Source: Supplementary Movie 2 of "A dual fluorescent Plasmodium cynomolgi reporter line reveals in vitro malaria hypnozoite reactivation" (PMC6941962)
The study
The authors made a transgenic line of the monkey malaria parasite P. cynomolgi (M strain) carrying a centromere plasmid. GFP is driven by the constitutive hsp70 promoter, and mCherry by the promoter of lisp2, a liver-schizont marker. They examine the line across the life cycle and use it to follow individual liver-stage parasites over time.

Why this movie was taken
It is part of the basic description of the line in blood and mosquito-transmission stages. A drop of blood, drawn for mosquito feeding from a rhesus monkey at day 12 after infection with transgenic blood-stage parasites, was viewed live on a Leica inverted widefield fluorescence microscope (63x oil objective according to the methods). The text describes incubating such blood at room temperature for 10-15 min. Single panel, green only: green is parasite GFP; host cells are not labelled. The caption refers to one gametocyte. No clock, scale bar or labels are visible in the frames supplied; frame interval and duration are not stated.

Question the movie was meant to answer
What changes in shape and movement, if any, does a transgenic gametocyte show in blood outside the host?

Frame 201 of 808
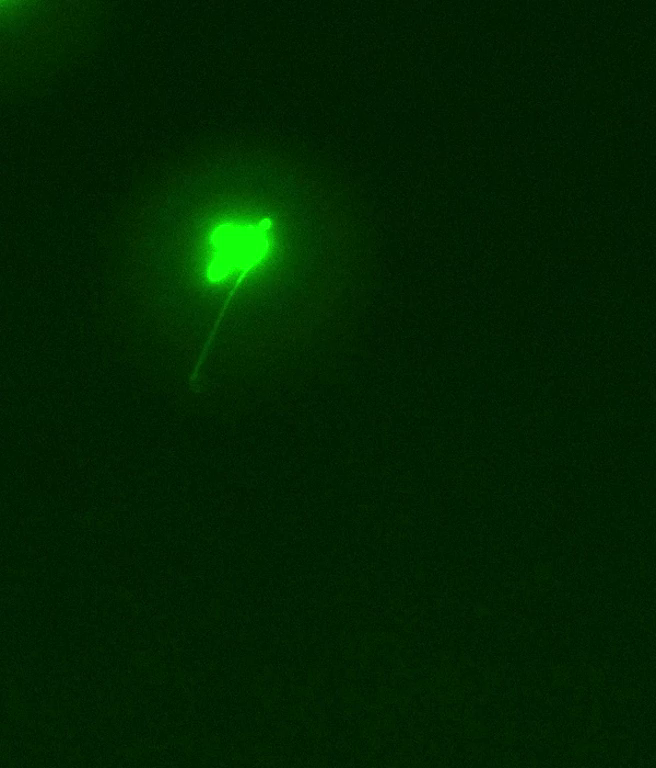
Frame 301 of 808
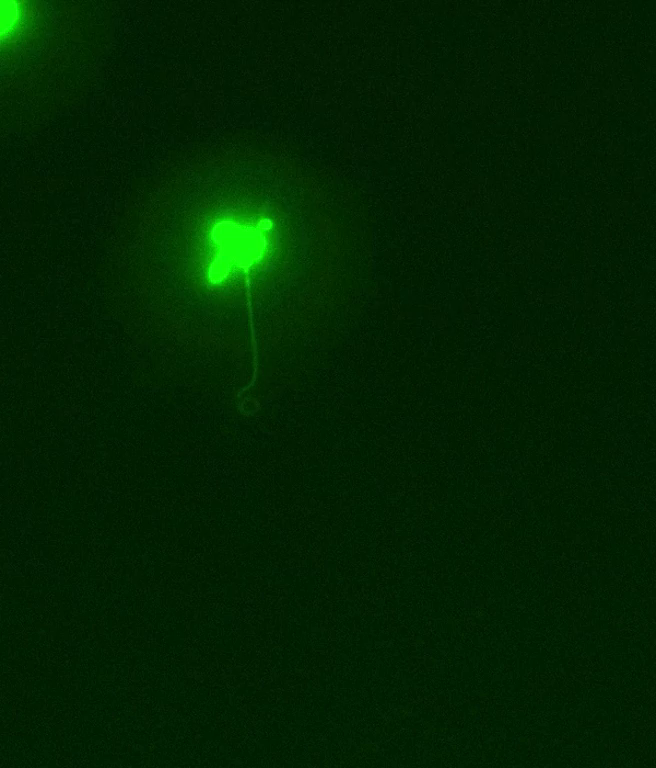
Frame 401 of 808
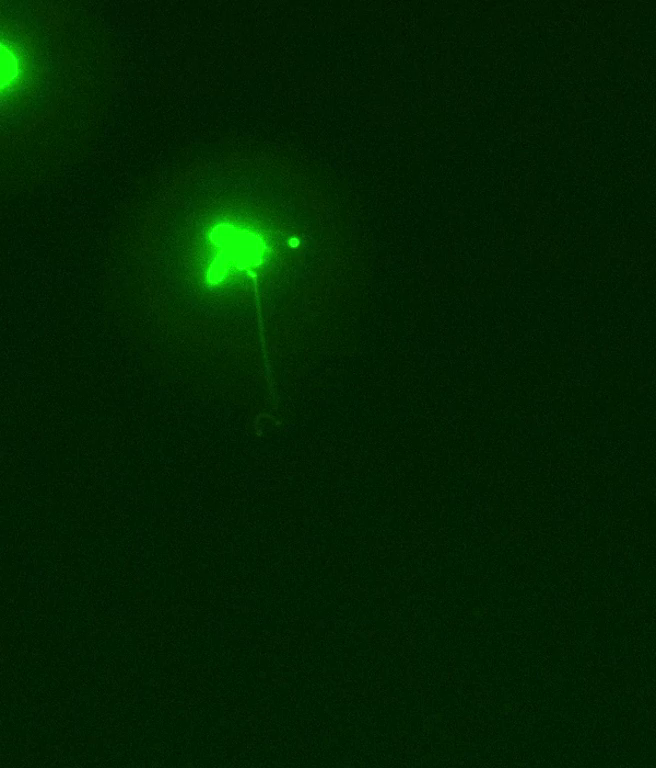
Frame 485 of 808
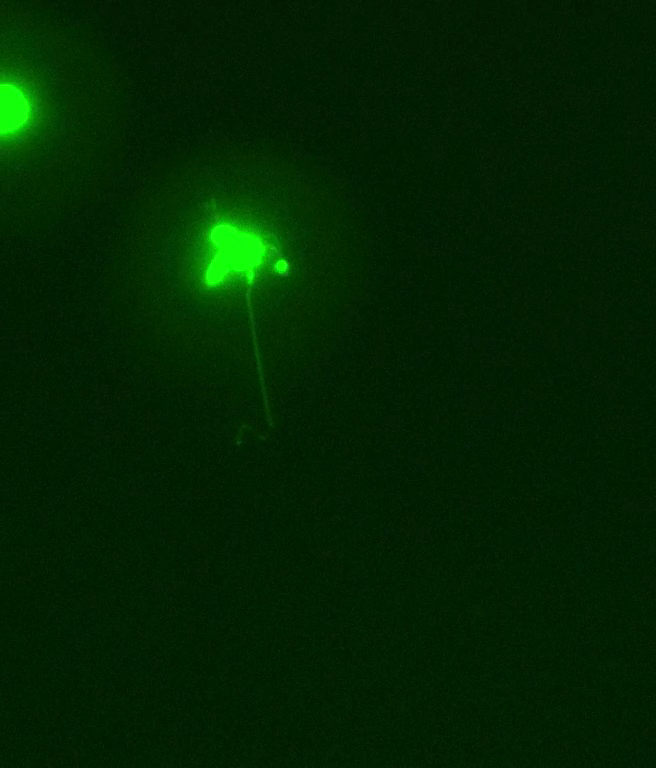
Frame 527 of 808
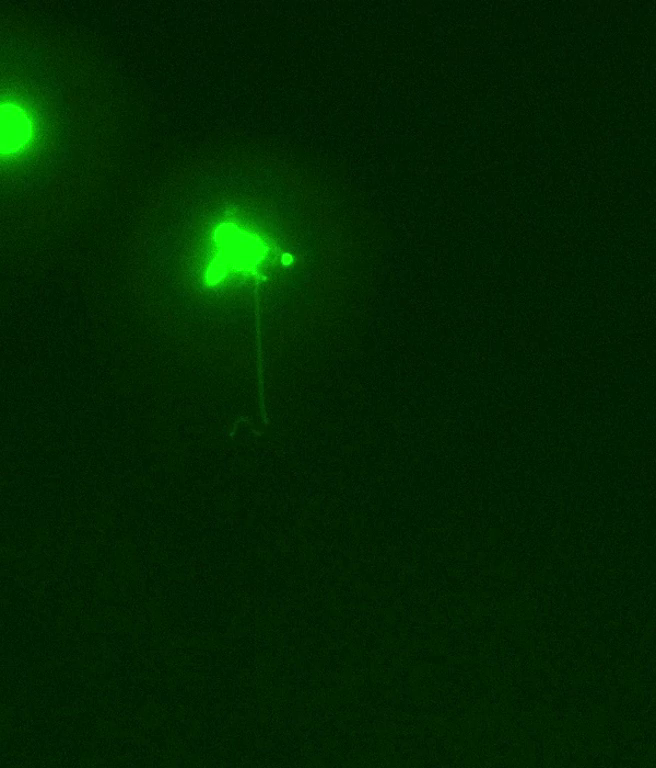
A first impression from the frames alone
Straight part of the gamete lengthens gradually while the bent zone is displaced outward. Frames: at about 182-227 the straight shaft is roughly half to two-thirds as long as at about 432-527, when it plateaus; a curled end remains beyond it throughout. The notes describe the shaft as straight but do not mention this lengthening. Inference: either more gamete is slowly extruded from the body, the stiff state spreads toward the far end, or the neck is drawn out. The shaft keeps nearly full length after release, which argues against much of the gain being elastic neck. Tilt into the focal plane could add apparent length.

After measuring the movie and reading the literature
Malaria sperm cell lengthens before its release
In one filmed malaria gametocyte, the straight part of one attached male gamete got longer, pushing its curled free end outward, then stopped before the gamete came free; ordinary sliding-out of a ready-made flagellum is the likeliest cause, but sliding itself was not seen and the later part could instead be an outward-moving bend.

The movie shows a P. cynomolgi male gametocyte releasing gametes. The question was whether the straight part of one tethered gamete lengthens before release, and why. Everything here concerns one gamete.

No test could show the cause directly. No mark was seen sliding along the shaft, there is one focal plane, and no other opened movie contains a gamete.

The lengthening is seen. Repeated frames reduce frames 177-527 to 43 images. On 26 traced images the straight shaft is 79-127 px before frame 300, jumping with passing bends, 108-120 px at frames 301-361, and 152-157 px by frames 469-519. The free end also reaches farther from the body, 156 then 191 px. But the early 'half to two-thirds' figure rests on frames near 177 and 227, and the filament was already well out before frame 177.

Drift and codec repeats do not explain this. Tilt is unlikely for most of the window, since a rise from 124 to 154 px needs about 36 degrees and the shaft is mostly sharp; the blurred frame 177 is an exception.

Extrusion is the likeliest cause. Total contour, shaft plus curl, grows from 185±8 to 209±4 px, beyond a placement error of about 5 px per trace. A fluorescence-based length grows by 40 px from early to late tethered images (interval 32-49), and the freed gamete measures longer than the early tethered filament did.

Several results go against a firm claim. In the later window the shaft gains 40 px and the whole only 24 px. The fluorescence length over frames 301-615 has no significant trend, and raw filament fluorescence shows no net rise over frames 193-615. Shaft density falls by 15%, more than the 6% bleaching proxy. Outward bend migration, some thinning, or an out-of-plane curl could therefore supply part of the late gain. I give extrusion 0.65 for the whole window and about 0.5 for the late part.

The source text says only that exflagellation could be watched; Figs 1 and 2 and the supplements read do not measure it. The process is known: full-length axonemes emerging have been filmed in P. falciparum, and beating is said to drive the axoneme outward. What remains new is a length course with a pause before release in a single P. cynomolgi gamete. Fast 3D imaging with a tubulin label in more cells would settle the cause.

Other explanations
1. Bend or stiff state moving outward on a fixed length. For: curl 73 to 56 px while shaft gains 40 px; raw fluorescence has no net rise over f193-615. Against: total contour and reach grow; dim gaps in late curls mean they are partly out of plane. Test needed: 3D contour; cannot be run. Sole cause over the whole window 0.12; contributor about 0.5.

2. Elastic neck, or stretching/thinning. For: shaft line density falls 185 to 158 (-15%), bleaching proxy only about 6%, raw fluorescence flat. Against: pure stretching by 34% predicts about 25% loss; axonemes barely stretch (established knowledge); freed shaft 135-151 px. 0.12.

3. Tilt into the focal plane. 124 to 154 px needs about 36 degrees; shaft widths are similar base to end, about 4-6.6 px at f227-285 and 5 px at f501. But f177 is blurred (6-10 px), so its 79 px may be partly tilt or motion; late widths also vary up to 12 px (f401). Main cause 0.06.

4. Codec, drift, saturation: repeats removed, drift about 5 px. 0.02.

5. Axoneme still assembling (PMC10719364 suggests extension may continue): not separable. 0.03.

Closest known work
Nearest: PMC8853644 (opened), live P. falciparum: after initial emergence 'the full length of axonemes continued to emerge in a rapid motion'. Same: progressive emergence in live cells. Differs: species and tubulin label; no length curve, shaft/curl separation or pause before release in the passages read. That length course in one P. cynomolgi gamete is all that is left as new.
PMC2944832 (opened): budding 'requires flagellar beating, both to complete cytokinesis and to drive the axoneme and the membrane outwards from the residual gametocyte body'. States the mechanism, P. berghei; no extrusion course.
PMC10719364 (opened): P. berghei volume EM; basal bodies protrude first with an assembled axoneme; axonemes 3-20 µm. Fixed cells.
PMC4150949 (opened): exflagellation needs vigorous beating to liberate gametes.
PMC13485598 (opened): genetics of release; no matching kinematics in the passages read.
Sinden & Croll 1975, cited by PMC4150949, was not available to read; a search for holographic work on malaria gametes found none.

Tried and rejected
Automatic shaft march: follows loops, coarse check only. Kymograph of shaft density: no usable material marker. Raw filament fluorescence: no net rise over f193-615, counts against a simple extrusion reading. The fluorescence length falls to 145 px at f531-615 while still tethered, so it cannot prove the late gain. The first mask-robustness run crashed and was repeated with a guard. Reach at f1-60 not used because a separate free gamete may be included.

